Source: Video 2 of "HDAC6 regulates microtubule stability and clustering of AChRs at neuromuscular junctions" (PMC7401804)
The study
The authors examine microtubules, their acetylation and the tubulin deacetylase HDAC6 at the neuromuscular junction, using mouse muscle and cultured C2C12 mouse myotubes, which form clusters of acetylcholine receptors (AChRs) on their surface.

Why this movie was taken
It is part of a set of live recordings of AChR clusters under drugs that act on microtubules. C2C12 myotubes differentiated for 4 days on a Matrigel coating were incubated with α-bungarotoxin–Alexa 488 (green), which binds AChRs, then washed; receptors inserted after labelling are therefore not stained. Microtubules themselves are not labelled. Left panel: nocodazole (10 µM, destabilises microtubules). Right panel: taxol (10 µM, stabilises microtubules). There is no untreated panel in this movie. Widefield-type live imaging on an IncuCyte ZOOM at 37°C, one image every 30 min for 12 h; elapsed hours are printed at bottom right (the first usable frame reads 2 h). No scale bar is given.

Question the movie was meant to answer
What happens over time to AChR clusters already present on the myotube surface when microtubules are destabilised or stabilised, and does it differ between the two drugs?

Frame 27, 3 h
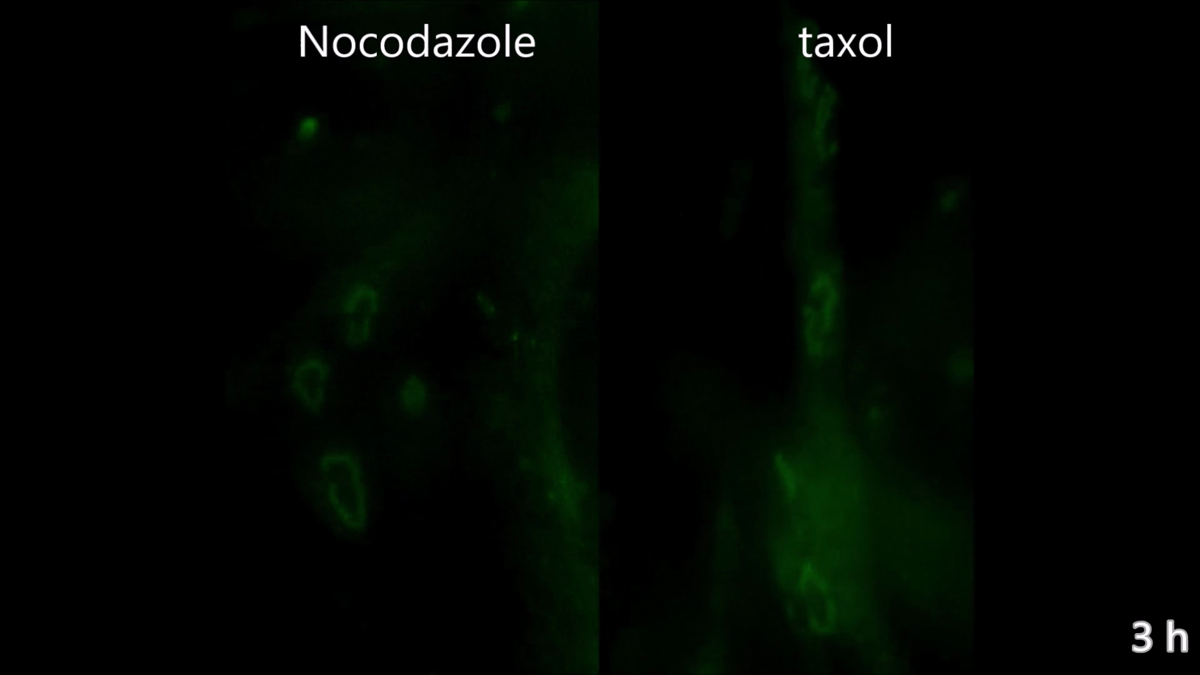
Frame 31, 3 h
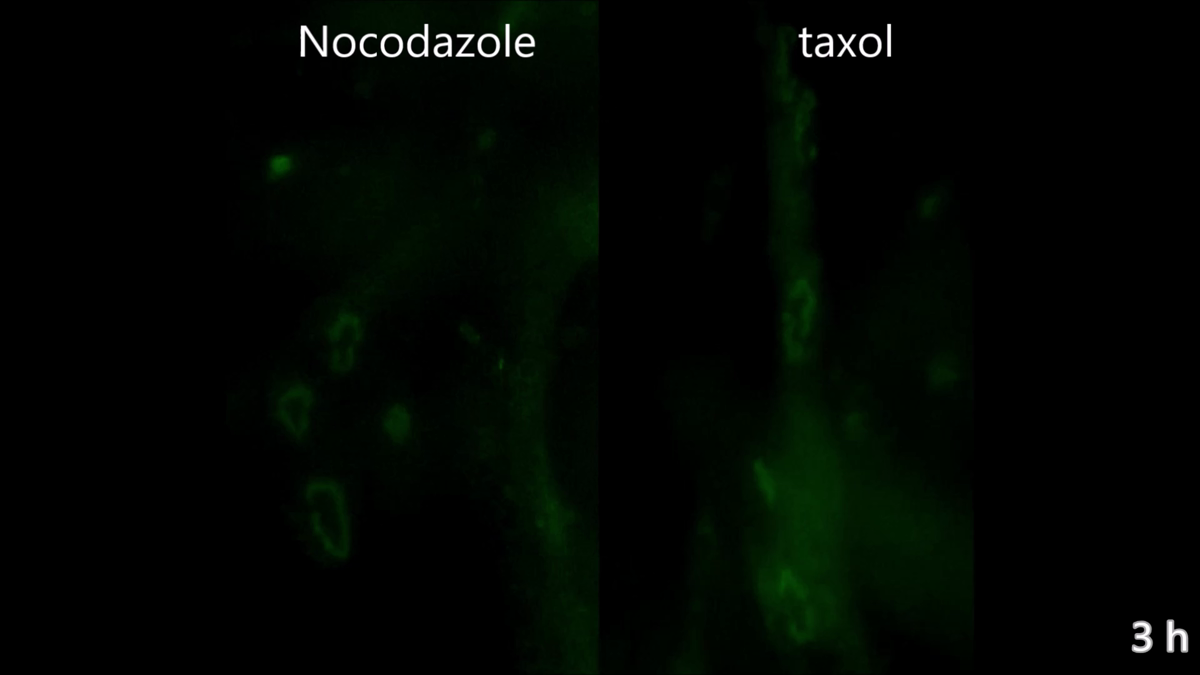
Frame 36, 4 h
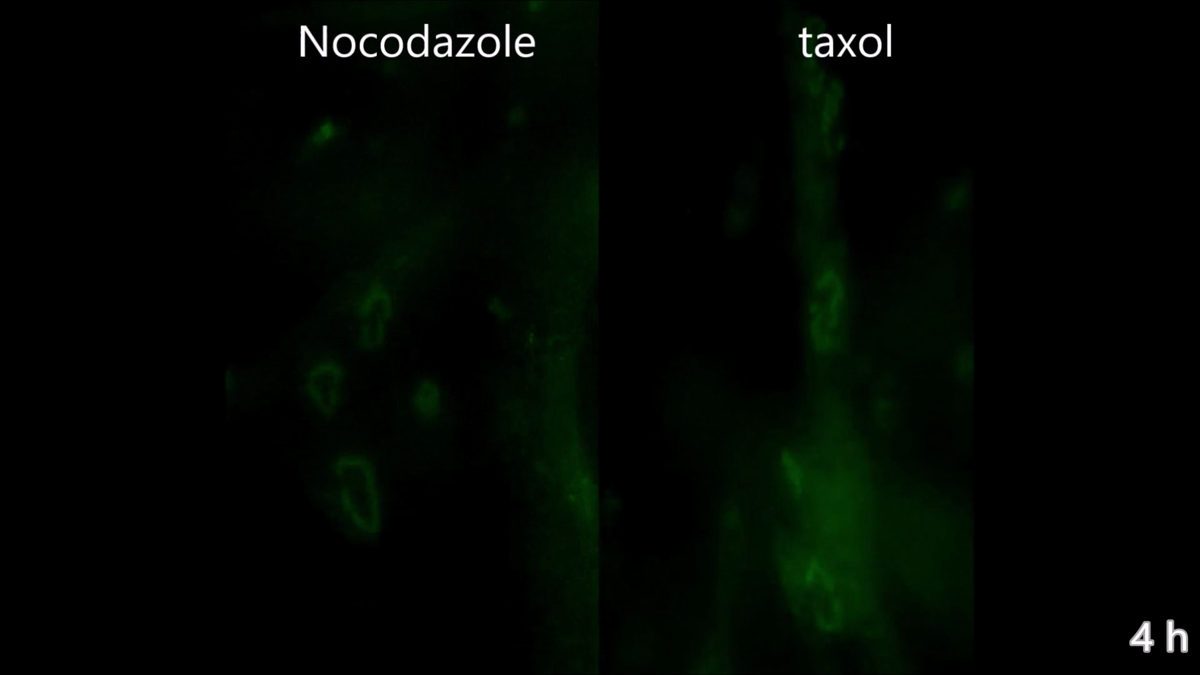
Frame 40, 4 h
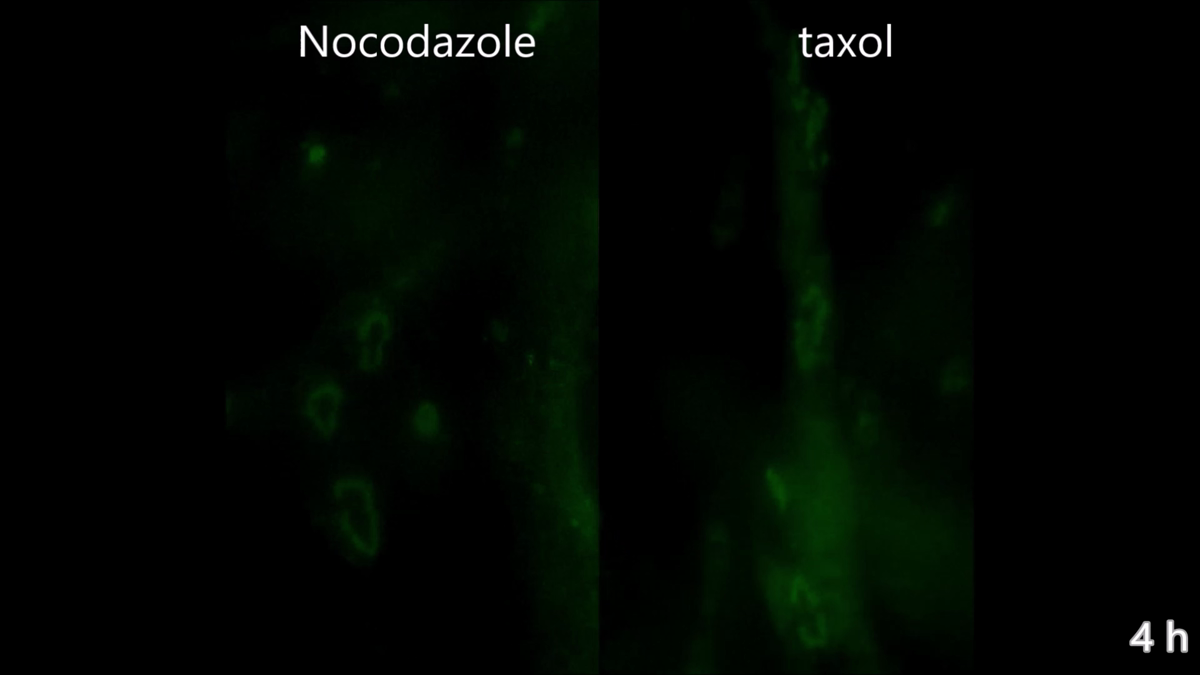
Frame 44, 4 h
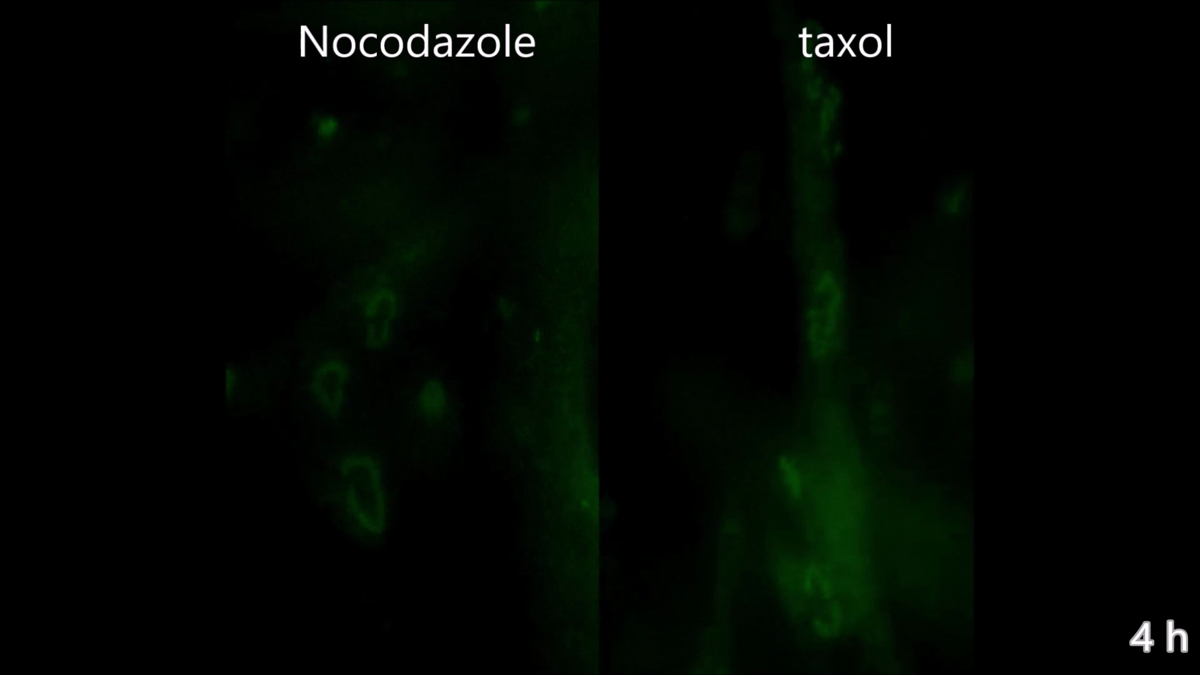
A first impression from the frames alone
The cell body withdraws past a receptor cluster that stays in place, and the bar is among the best-preserved clusters. Seen: at 2 h the bar lies inside the glowing myotube edge. From about 3 to 6 h the glow recedes by roughly one bar length, leaving the bar on dim ground. Its angle, shape and contrast hold to 12 h, while the clusters on the narrowing cell lose outline. A faint bridge may join bar and shaft around 6 h, but it is near the detection limit. Known: laminin receptors and podosome-type adhesions can tie AChR scaffolds to the matrix. Inference: the cluster may be a fixed matrix anchor that keeps its receptors through retraction, so substrate attachment may matter more for retention than microtubule state. Alternatively, the bar belongs to a flat neighbouring cell and was only overlapped by the glow.

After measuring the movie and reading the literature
Shrinking muscle cell held at one receptor patch
In one taxol-treated cultured muscle cell, the flank shrank back for hours but stayed drawn out to a single bar-shaped patch of acetylcholine receptors, which kept almost all of its label; whether that patch truly anchors the cell was not tested.

What cannot be settled comes first. Only receptors are labelled, so no test here shows attachment to the dish, tension or membrane identity, and the film has no vehicle panel. The case is one bar on one myotube.

What is seen: the myotube loses the broad left flank of its lower body. In frames registered to the bar, the glow edge below it moves about 50 pixels to the right, mostly between 3 and 6 h. Repeated frames and stage jitter do not explain this. The bar keeps its horizontal distance to the mid and lower rings within a few pixels, though vertical distances change by up to 23 pixels, so it is near-fixed rather than proven fixed.

The cell does not simply clear the bar. A notch forms between bar and lower ring, and the outline stays drawn out to the bar by about 15, then 10 pixels from frame 69 to 129 after the bar's halo is removed. A copied bar pasted elsewhere on the shaft gave errors of at most 6 pixels. By frames 142-161 the bulge is within that error, and a second test gave nothing from frame 120, so the web may thin or part. This favours one cell held at the bar over a bar on a neighbour, without proof.

The bar keeps about 95% of its integrated label, but it turns by 14 degrees and shortens from 46 to 38 pixels. Its shape is the best kept of four clusters on its cell: 0.80 against 0.61, 0.60 and 0.33. This does not show that anchoring saves receptors. Of two clusters on the withdrawing flank one kept its shape, and four of four nocodazole clusters ended at 0.76-0.88, including a compact plaque that also gained contrast. Compactness or focus could explain the bar. In Video 1 there is no measured repeat; by eye one TSA ring keeps a dimming outline, while two small control clusters fade.

The source paper counts cluster loss; its Fig. 4E taxol row leaves this bar out of the crop, and Figs. 3 and S2 do not show the event. The nearest paper, PMC7093154, already shows matrix-dependent bottom clusters with vinculin, talin and paxillin. What remains is one filmed case of a withdrawing edge drawn out to such a cluster. A membrane dye with paxillin or dystroglycan, in vehicle and taxol, would decide it.

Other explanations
(1) Bar on a flat neighbouring cell, overlapped by the glow: about 20%. For: a diffuse flat patch lies up-left of the bar; the web is not demonstrable at the end. Against: outline drawn to the bar at fr 69-129 beyond the control error; bar turns steadily. Decisive test, membrane dye, cannot be run. 
(2) Glow is only out-of-focus or internalised label, not a cell edge: about 10%. For: no phase image; labelled receptors can be taken up. Against: directed sweep, notch and a lobe crossing the lower ring; bar width steady at 11.6-11.9 px, so no defocus there. 
(3) The bar's preservation is a property of compact clusters, focus or background rather than of attachment: about 50% as the reason for preservation (separate from where the bar sits). For: a compact nocodazole plaque behaves alike, 0.88 and 1.42; a bar is a simple shape; clusters on the rounding shaft may leave focus. Against: integrated label itself is flat. Two small control clusters that fade in Video 1 (by eye) count against both compactness and anchoring as sufficient. 
(4) Stage jitter, repeated frames, display scaling: rejected for the edge movement.

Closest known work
Nearest: PMC7093154 (passages opened). Same: receptor clusters at the bottom of muscle cells depend on matrix proteins and carry vinculin, talin and paxillin; stability depends on MMP activity. Differs: mainly Xenopus muscle, no retracting cell, no edge held at a cluster. 
PMC7066178 (passages opened): C2C12 clusters form at the myotube bottom on laminin, adhesion complexes stabilise postsynaptic components; myotubes detach easily. No cluster followed through retraction. 
PMC8430516 (passages opened): drebrin, podosomes and microtubules at clusters; no retraction. 
PMC2793544 (passages opened): cortactin at clusters; not this event. 
PMC8585010 (search entry only): Tks5 and stabilisation of postsynaptic machinery. 
Inward-bowing edges between adhesions are general cell mechanics (knowledge; a check found no closer match). Older work on substrate-attached clusters in rat myotubes is recalled only and was not returned by a check. 
Left as new: one filmed case of a withdrawing myotube edge drawn out to a receptor cluster.

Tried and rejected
Fixed-box tracking drifted off the bar; replaced by segmentation. Half-maximum length overstated shortening because the peak rose; fixed threshold used. Additive web test: positive to fr 108, about zero at fr 120-161; its control rows run near the lower ring, but the late result is kept as evidence against. Outline test fails in early frames. My earlier statement that the web lasts to the end was withdrawn after the paste control. The paste control assumes a symmetric bar halo. Nocodazole cluster as stage reference is inexact. Video 1 cluster tracking failed, and whole-panel alignment served only for viewing.

